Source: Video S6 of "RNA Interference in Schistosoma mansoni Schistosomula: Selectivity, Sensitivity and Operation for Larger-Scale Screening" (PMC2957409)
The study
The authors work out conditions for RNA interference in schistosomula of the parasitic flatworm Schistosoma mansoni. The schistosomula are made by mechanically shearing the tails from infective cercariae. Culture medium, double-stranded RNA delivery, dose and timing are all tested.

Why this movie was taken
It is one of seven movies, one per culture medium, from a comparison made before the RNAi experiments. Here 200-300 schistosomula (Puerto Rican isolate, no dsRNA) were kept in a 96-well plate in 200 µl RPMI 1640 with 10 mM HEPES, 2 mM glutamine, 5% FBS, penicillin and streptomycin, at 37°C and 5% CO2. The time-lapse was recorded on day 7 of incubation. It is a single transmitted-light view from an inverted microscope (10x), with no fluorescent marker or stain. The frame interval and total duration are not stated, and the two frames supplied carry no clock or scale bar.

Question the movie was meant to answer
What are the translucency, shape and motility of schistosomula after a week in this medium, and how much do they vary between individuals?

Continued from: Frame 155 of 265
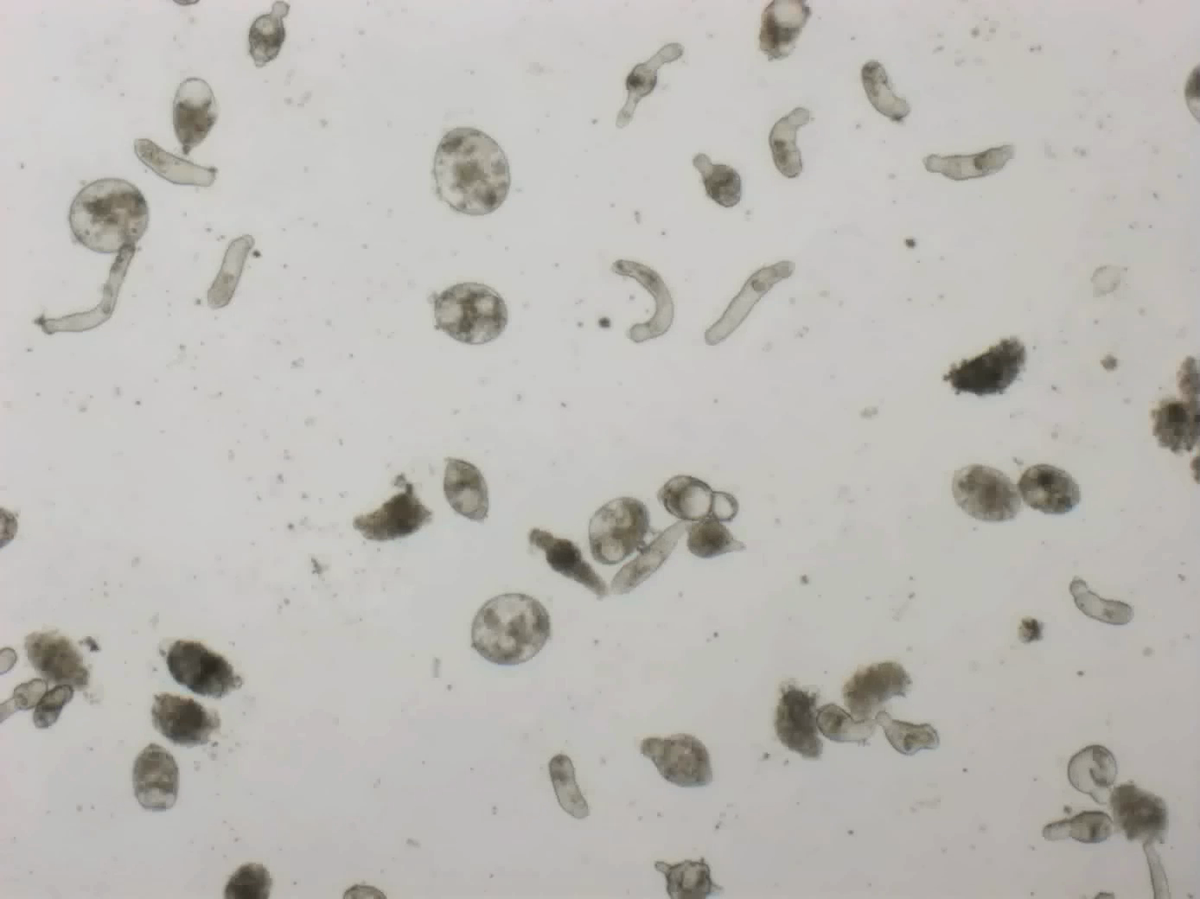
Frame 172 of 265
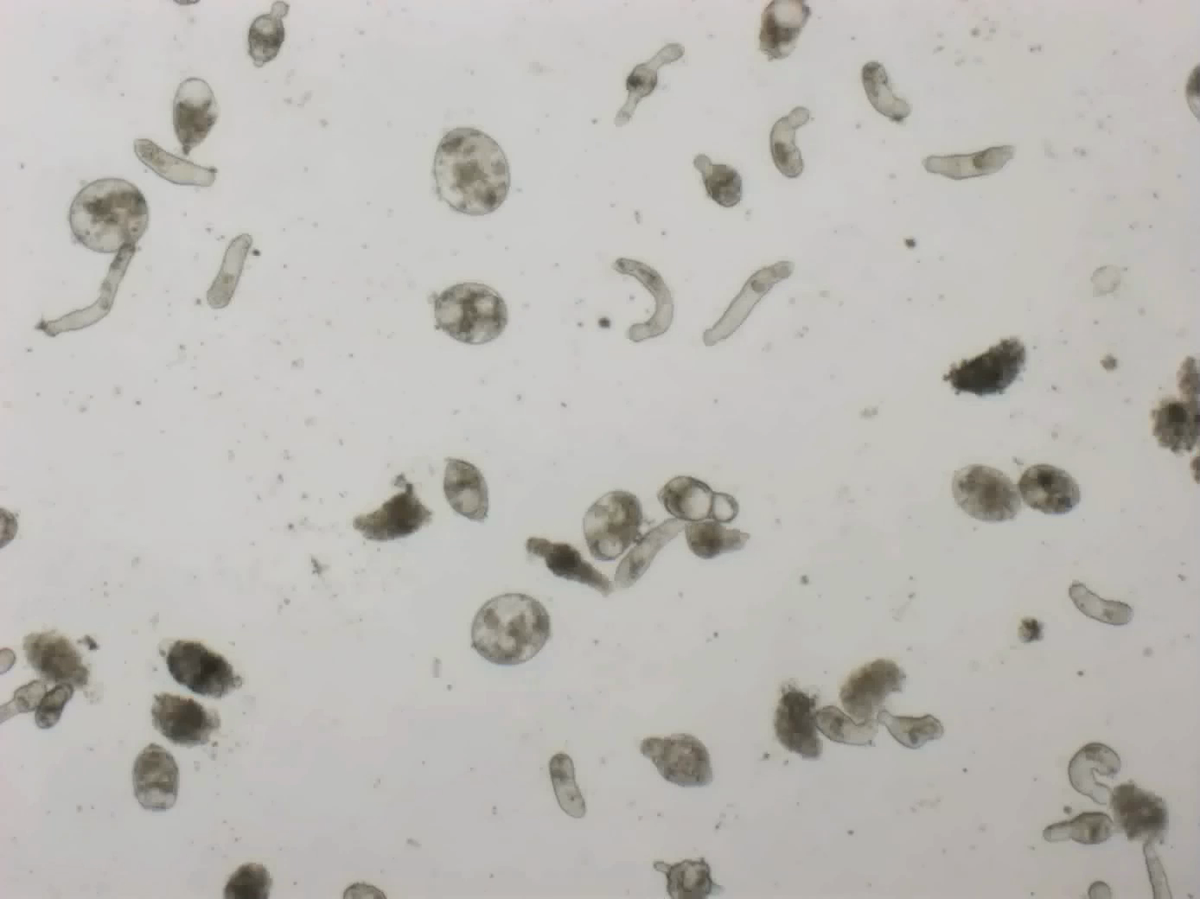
The tapered dark larva in the central group completes a full muscle cycle. It draws in its pointed end until the body is almost round, then late on pushes out a blunter, paler tip. Longitudinal shortening followed by circular squeezing would produce this order, and its recurrence shows that this larva can still work both layers despite its opacity.

Beside it, the spindle-shaped clear larva gives up its straight posture and arches its upper end toward the blistered body. The adjoining sphere and the dark constricted larva shift and turn slightly late in the bend without reshaping, so they were probably moved by contact.

In the lower edge group, the clear larva stays nearly closed before opening into a hook late on, again making its roundness a held, reversible posture. Among the opaque bodies, the necked larva farther from the ragged one lengthens, and the long process eases its bend slightly. The remaining spheres and granular bodies show no contraction, and no active larva travels.

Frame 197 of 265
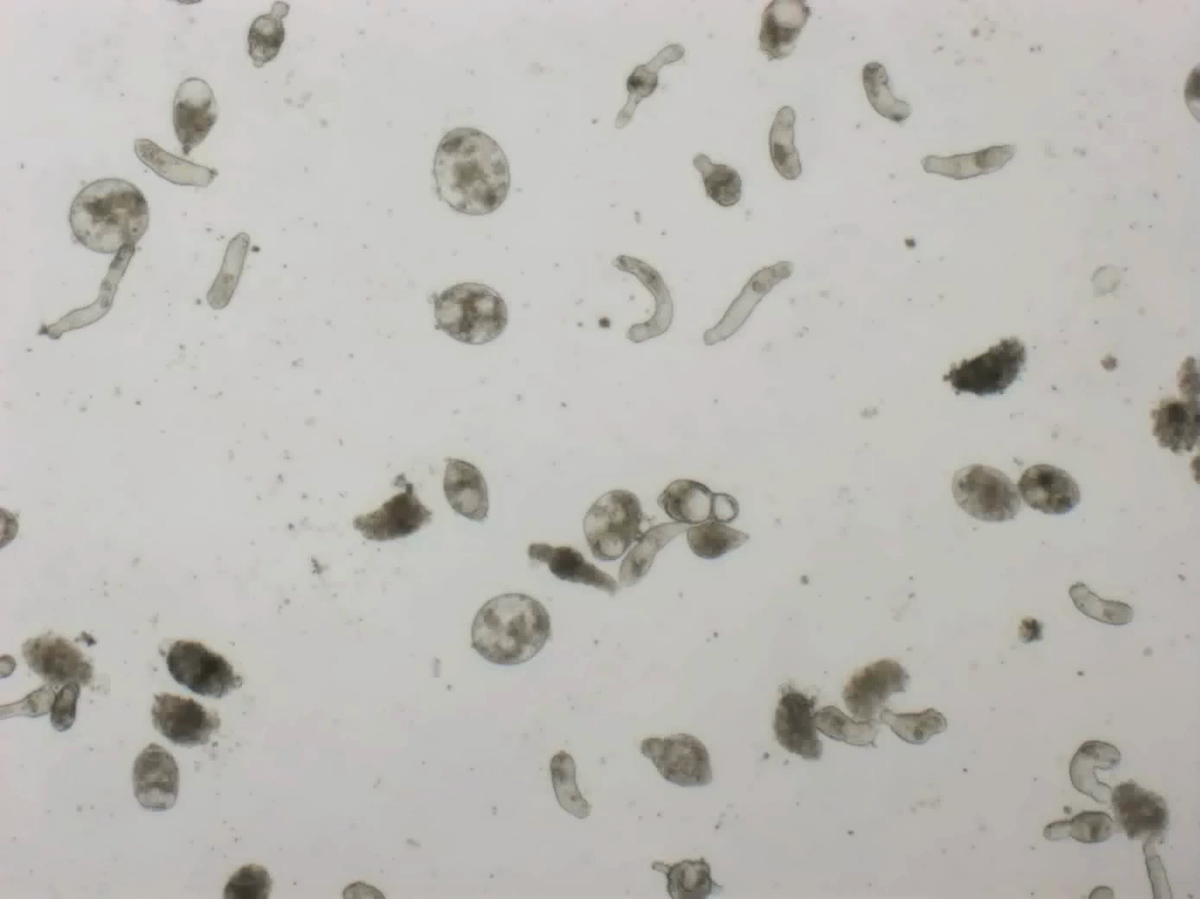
Longitudinal muscle probably relaxes in several bent larvae, letting circular muscle restore length. The repeatedly hooking larva near the upper edge gradually straightens into a smooth spindle. In the lower edge group, the clear larva opens its curl into a wider hook, so both have again reversed a held posture.

Activity is also clear in a crowded pair at the left edge, beneath a granular body. One clear larva draws its outer part into a narrow process behind a rounded end, probably by local circular squeezing. Its darker oval neighbour turns more upright with little change in shape, so contact may have moved it.

In the central group, the tapered dark larva loses its distinct blunt tip and ends as a smoother, pointed cone. The arched clear larva keeps its upper end against the blistered body, suggesting sustained contraction.

The large spheres and granular bodies show no contraction of their own, and the long process barely moves. Contractility persists in the same minority, still without crawling.

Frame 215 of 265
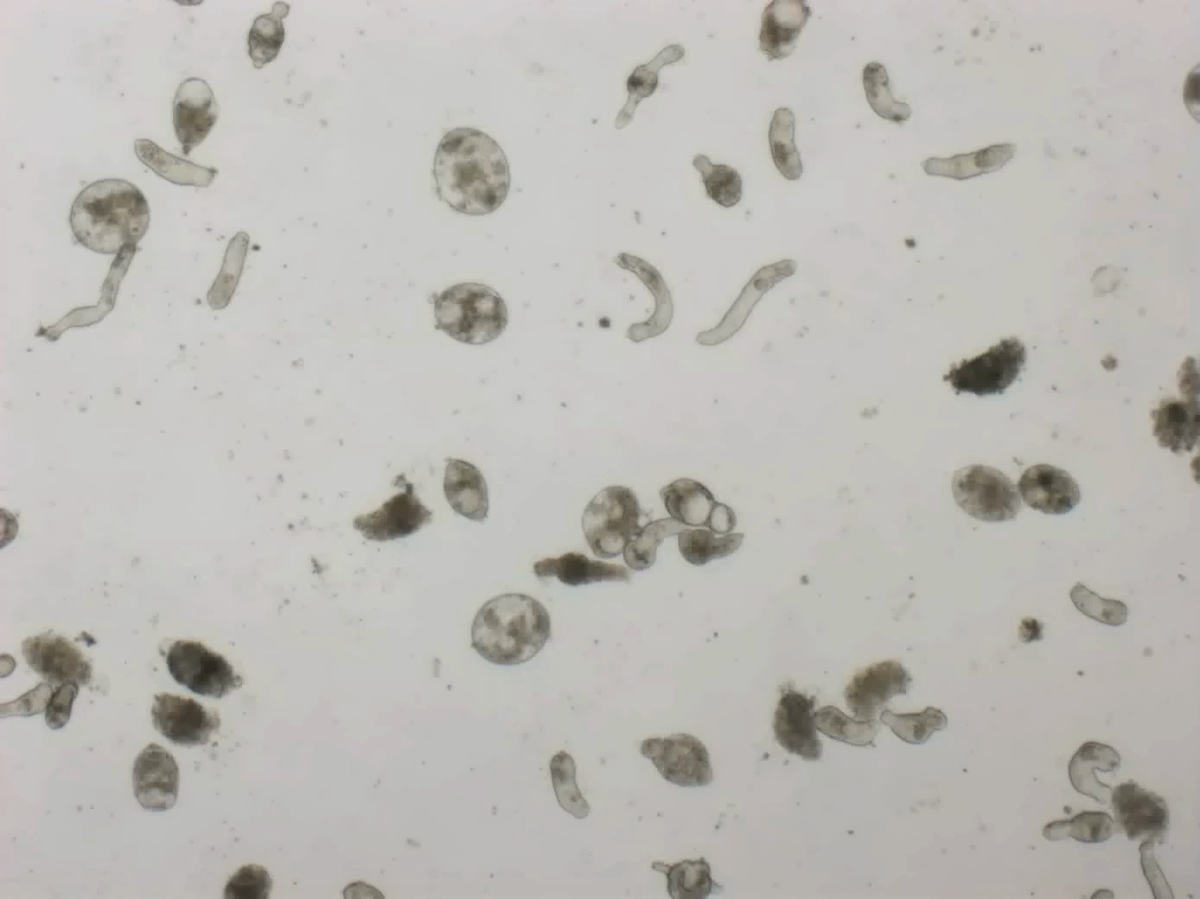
Longitudinal muscle probably now drives the clear larva in the central group into a tighter bend. It keeps its upper end against the blistered body while its lower end shortens, rounds and draws up toward the adjoining sphere, with most of the change in the second half of the interval. The dark constricted larva beside that end swings flatter at the same time with little reshaping, so contact probably turned it, though weak movement of its own cannot be excluded.

The tapered dark larva stays plump until late, then pushes its tip out into a longer, blunter finger. This again fits circular squeezing after a contracted phase, and its lobed neighbour tilts slightly alongside.

Near the upper edge, the long slender larva extends its lower end and gains a gentle S-bend, as unequal longitudinal tension on its two sides would produce. The long process kinks slightly more. The large spheres and granular bodies keep their shapes, and the active larvae still flex without crawling.

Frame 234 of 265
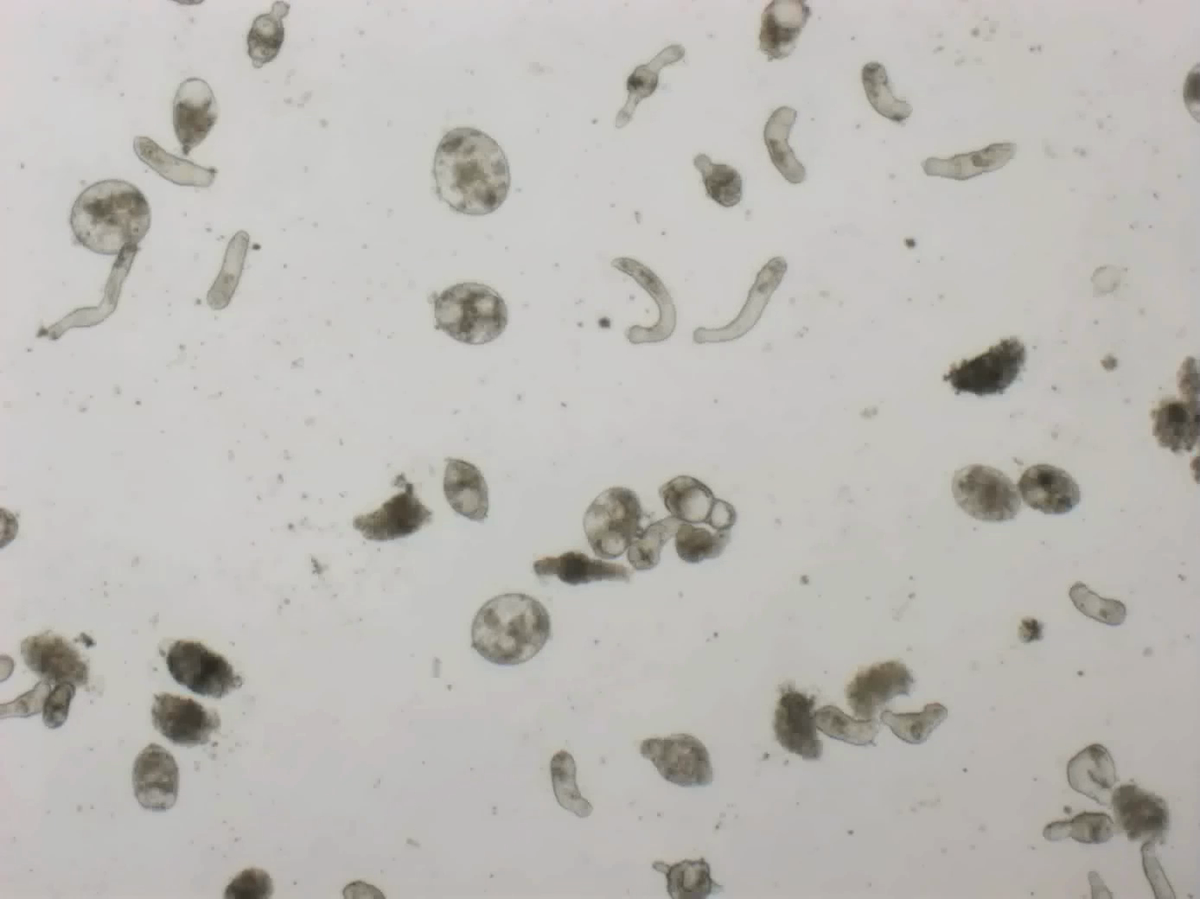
Bending now dominates in the active larvae, probably because longitudinal muscle is shortening more on one side. The long slender larva near the upper edge turns its lower end sideways early and holds it, so its S-bend becomes a single elbow. The curved larva beside it thins and slightly extends its upper end, as circular squeezing would produce. The spindle-shaped larva above them, which had straightened, bends again gradually. In the lower edge group, the clear larva closes its hook by mid-interval and stays nearly closed, repeating its familiar cycle.

The tapered dark larva in the central group shortens its finger-like tip and late on pulls it in almost fully, so longitudinal contraction again follows extension. Among the opaque bodies, the necked larva farther from the ragged one loses its constriction and broadens at its outer end, which suggests circular muscle relaxing there.

Another larva, lying mostly outside the view at the lower border, reshapes too. The rounded end it has shown there sinks almost out of sight, then a narrow, pointed end pushes in and stays. Circular squeezing after a contraction would produce this, although some movement of the hidden body cannot be excluded. The large spheres and granular bodies show no contraction.

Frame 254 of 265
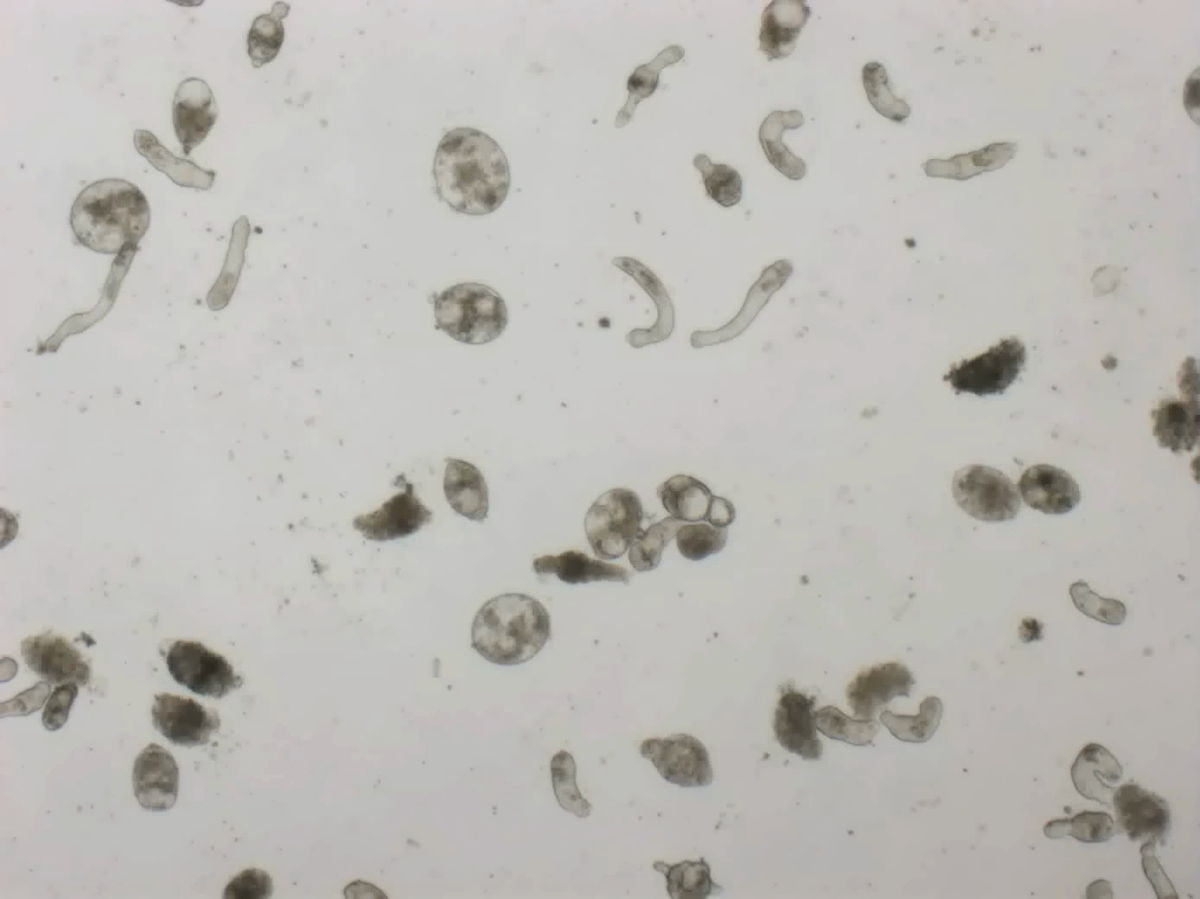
Muscle layers in neighbouring larvae again work out of step. The repeatedly hooking larva near the upper edge curls tightly early and largely holds the bend, as sustained longitudinal shortening on one side would produce. Among the opaque bodies, the necked larva farther from the ragged one bends its outer end slowly and turns it into a hook only late on. In the central group, the tapered dark larva first pushes its tip out again along the blister, then draws it in and becomes almost round, so a short extension precedes the longitudinal contraction.

Other larvae extend. The long process beside the sphere eases its kink and reaches outward, and the clear larva next to it lengthens and narrows at its upper end late on, probably as circular muscle squeezes. The clear larva on the sphere's other side, quiet until now, narrows and develops shallow constrictions. In the lower edge group, the nearly closed clear larva opens into a hook again.

The pointed end at the lower border shortens and becomes broad and blunt, reversing its extension as longitudinal contraction would. The large spheres and granular bodies still show no contraction of their own.

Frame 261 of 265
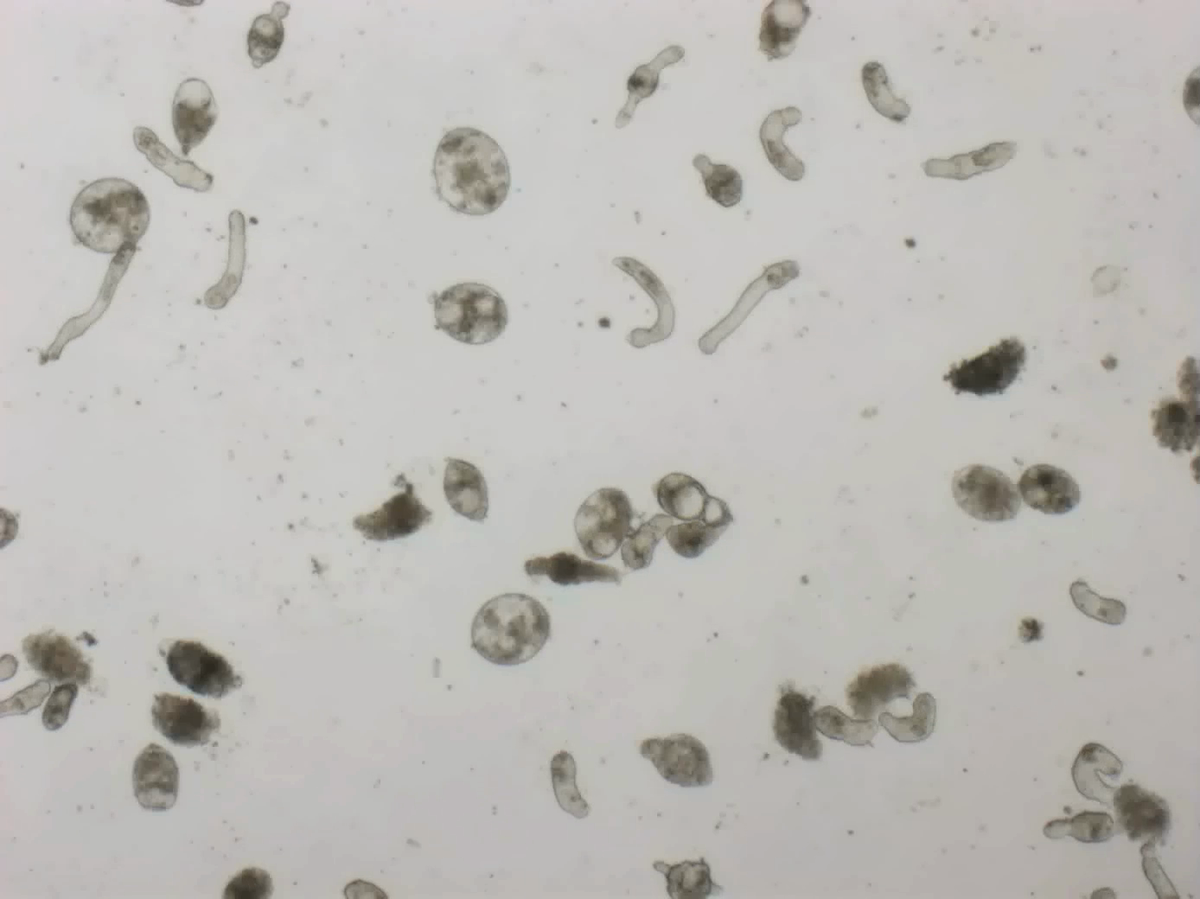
The tapered dark larva in the central group starts another extension, and its muscle visibly shifts its neighbours. It stays almost round at first, then after mid-interval pushes a pointed end out beside the blister, as circular squeezing after longitudinal shortening would produce. As the point emerges, the sphere, the blistered body, the dark constricted larva and the arched clear larva shift together, away from the tip. The sphere and the dark larva barely reshape, so they were most likely carried by contact. The blister also looks less round where the tip meets it, suggesting a soft wall that yields passively.

Other larvae move in opposite senses. The long slender larva near the upper edge loses its elbow and straightens, so that posture too was reversible, while the necked larva among the opaque bodies bends its hooked end further round. The clear larva next to the long process narrows and lengthens further, leaving a rounded knob at its lower end, and the process itself straightens slightly. The clear larva on the sphere's other side becomes more wavy in outline, as uneven circular contraction would produce. The isolated spheres and granular bodies remain still. This fits the same split as before: persistent contractility in some larvae, without clear crawling.

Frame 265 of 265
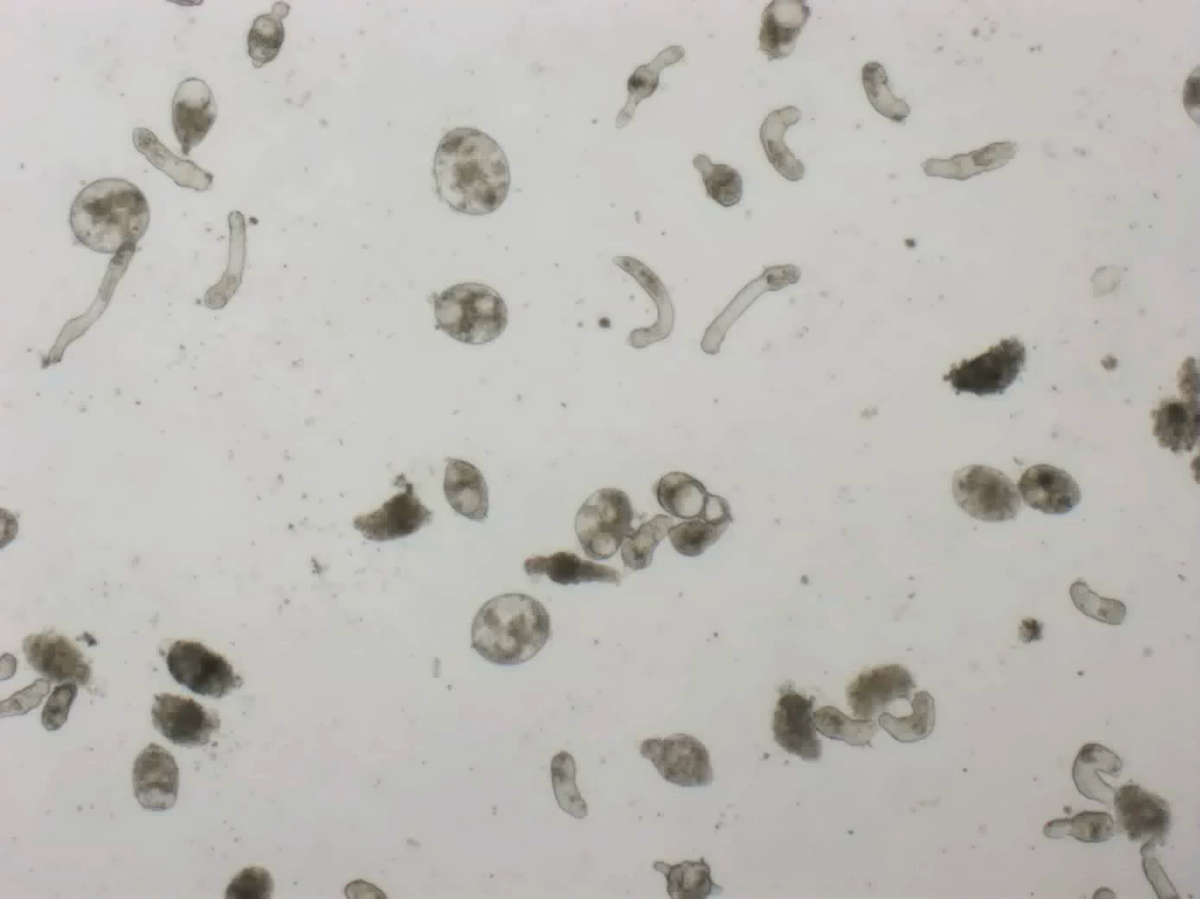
Longitudinal muscle probably tightens along one side of the long slender larva near the upper edge, because the body that had just straightened bows again. Its upper end, beside the dark internal patch, tips over gradually. The earlier elbow formed toward the lower end, so this larva can bend at different places along its body. In the central group, the tapered dark larva largely holds its extended point against the blister, and the arched clear larva eases its bend slightly. The long process shifts its free end only a little.

The other larvae change too little over this short interval to show new activity, and the isolated spheres and granular bodies stay still. Across the movie, a week in this medium leaves a mixed population: some larvae, mostly clear but including at least one dark one, still contract and extend in place, while swollen and disintegrating bodies show no contraction. Sustained crawling never appears, and without a time scale, contraction rates cannot be judged.

